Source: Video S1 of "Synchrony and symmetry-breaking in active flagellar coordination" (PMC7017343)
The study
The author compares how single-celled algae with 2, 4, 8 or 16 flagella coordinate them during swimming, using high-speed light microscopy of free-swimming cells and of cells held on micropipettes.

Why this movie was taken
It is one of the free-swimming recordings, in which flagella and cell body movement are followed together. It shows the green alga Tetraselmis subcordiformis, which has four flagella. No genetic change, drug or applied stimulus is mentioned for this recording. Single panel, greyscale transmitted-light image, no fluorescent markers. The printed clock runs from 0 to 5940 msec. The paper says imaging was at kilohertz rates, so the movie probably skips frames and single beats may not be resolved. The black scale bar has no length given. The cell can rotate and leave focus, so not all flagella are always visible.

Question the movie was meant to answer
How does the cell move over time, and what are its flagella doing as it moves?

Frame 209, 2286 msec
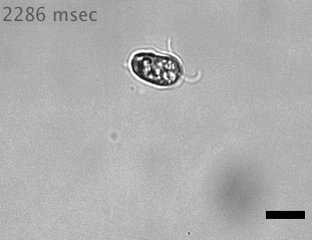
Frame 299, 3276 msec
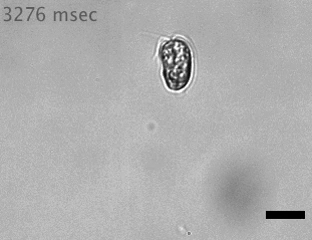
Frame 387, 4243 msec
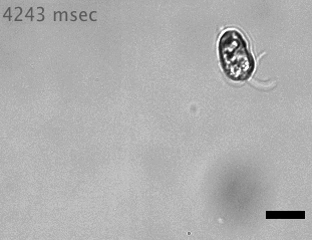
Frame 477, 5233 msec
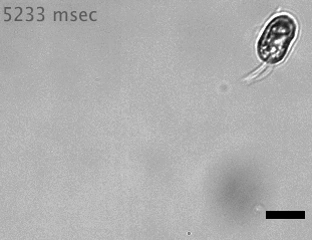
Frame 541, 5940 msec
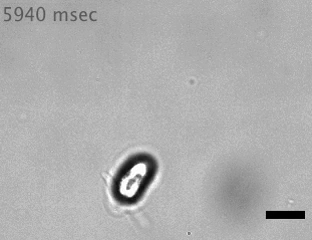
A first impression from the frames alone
Abrupt exit from about 18 circles, coinciding with release of the folded inner line. Seen: the cell turns the same way for about 5.1 s. At 5148-5181 msec the line folded over the inner shoulder lifts, strands spread to both sides of the pit, and net turning nearly stops within tens of msec, with no stated stimulus. Inference: circling is a long-lived flagellar state that the cell can leave suddenly, not a fixed defect. The switch probably happens at the level of a flagellar pair or its basal apparatus. Mechanical release from a surface is the main alternative. This is one event, and the order of lifting and turn arrest is barely resolved.

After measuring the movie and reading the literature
Alga leaves circling when idle flagella wake
A four-flagella alga circles for five seconds with flagella beating on one side only, then backs up for about a tenth of a second as folded flagella swing out, and swims off faster and nearly straight; the paper already reports and plots this switch.

What cannot be claimed comes first. This is one exit by one cell, sampled every 11 ms. The order of flagellar lift and turn arrest is not resolved, the trigger and mechanism are untested, and the distance from the glass is unknown.

The event itself is clear. The cell makes almost exactly 18 turns in one direction at about 1260 deg/s for 5.1 s and then stops turning. A two-line fit puts the break at about 5142 ms. My first tracking suggested that turning slowed before the folded line lifted. Repeating it with an outline that excludes flagella removed that support: windows ending before the lift stay within the normal circling range, and the first clearly low window (frames 463-472) already contains the lift.

With each frame rotated so the cell points upward, the reason for circling is visible. Flagella beat on the outer side while a line lies along the inner shoulder, apart from temporary lifts. At frames 470-472 that line swings forward, and strands then appear on both sides.

The tracks add a step that the first reader missed. During windows starting at frames 467-475 the cell moves backward along its own axis, to -251 px/s, with flagella ahead of it. None of 450 circling windows is negative, and the result does not depend on the flow correction. The cell then runs at 410-510 px/s, about twice its circling speed. This looks like a shock response, but the waveform is unresolved, so that name is an inference.

A stage jolt is unlikely because a second drifting particle moves evenly. Release from glass cannot be excluded. A temporary lift at frames 389-395 that did not end the circling counts against it. I do not claim these lifts as failed attempts: lifts at frames 10-18 came without slowing, and other slow stretches were not matched to lifts.

The source paper holds the main result. Figure 2b plots this track and its legend states a switch from a two-flagella spinning gait to a four-flagella gallop. Figure 4b shows a two-to-four switch in T. suecica after a fluid pulse, seen also in its movie; SV2 shows circling without exit. Figure 3a shows shocks in Carteria. The nearest other paper opened, PMC7616082, describes octoflagellate cells starting runs from rest through shocks.

The reader's inference of a state that the cell can leave suddenly is right and is the author's own. Its pair-level and basal-apparatus cause remains untested here. What is left as new is a measured brief reversal in one cell.

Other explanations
1. Mechanical release from glass as sole cause, 0.07. Needs cell height; cannot be run from this movie. For: steady focus during circling (area 1712-1797), changing soon after. Against: the folded flagellum lifts and refolds at frames 389-395 without an exit.
2. Stage jolt or flow pulse, 0.03. Tested: the second tracer moves evenly (250.6, 255.2, 259.9, 264.3 px at frames 463-493). Very local, light or chemical stimuli are untested.
3. Folded line is only a halo, 0.03. Against: a discrete strand stands off at frames 389, 390, 394, 471 and 472.
4. Apparent stop from out-of-plane rotation, 0.03. Against: the body stays elongated in the image and travels on a near-straight path.
5. Apparent reversal from flagella pulling the outline, 0.03. Tested with a body-only outline: reversal stays at -251 px/s.
6. Passive pushing explains the temporary lifts only, 0.5; the paper says so for small fluctuations of quiescent flagella.

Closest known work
PMC7017343 (source, main passages opened): nearest; same cell, same event, same explanation. Left over: a measured brief reversal at the exit, and temporary lifts.
PMC7616082 (passages opened): P. octopus-type octoflagellate run-stop-shock; cells start a run from rest through a shock, flagella thrown in front, backward motion, under 100 ms. Same kind of sequence; differs in species, flagella number, and starting from full stop rather than two-flagella circling.
PMC7616080 (passages opened): Chlamydomonas ptx1 switches between in-phase and antiphase; no idle pair recruited.
Searches in checks gave nothing closer.

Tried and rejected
Slowing before the lift: apparent in the first tracking, not supported with the body-only outline (pre-lift windows 11th percentile or higher). Aborted lift slows turning: first measure gave 941 deg/s, 1.6%; repeat gave 996-1039, 3-5% in the windows starting at frames 387-393, and slow windows also occur elsewhere. Frames 9-19 show lifts with no slowing (1237 deg/s, 38th percentile). Overall lift versus turn rate: r = +0.18, opposite to expectation and contaminated by passing particles. No forward-speed dip at the temporary lift (158-197 px/s). Shoulder-line contrast too noisy for timing. First tracer unusable after frame 490. Duplicated frames: none.

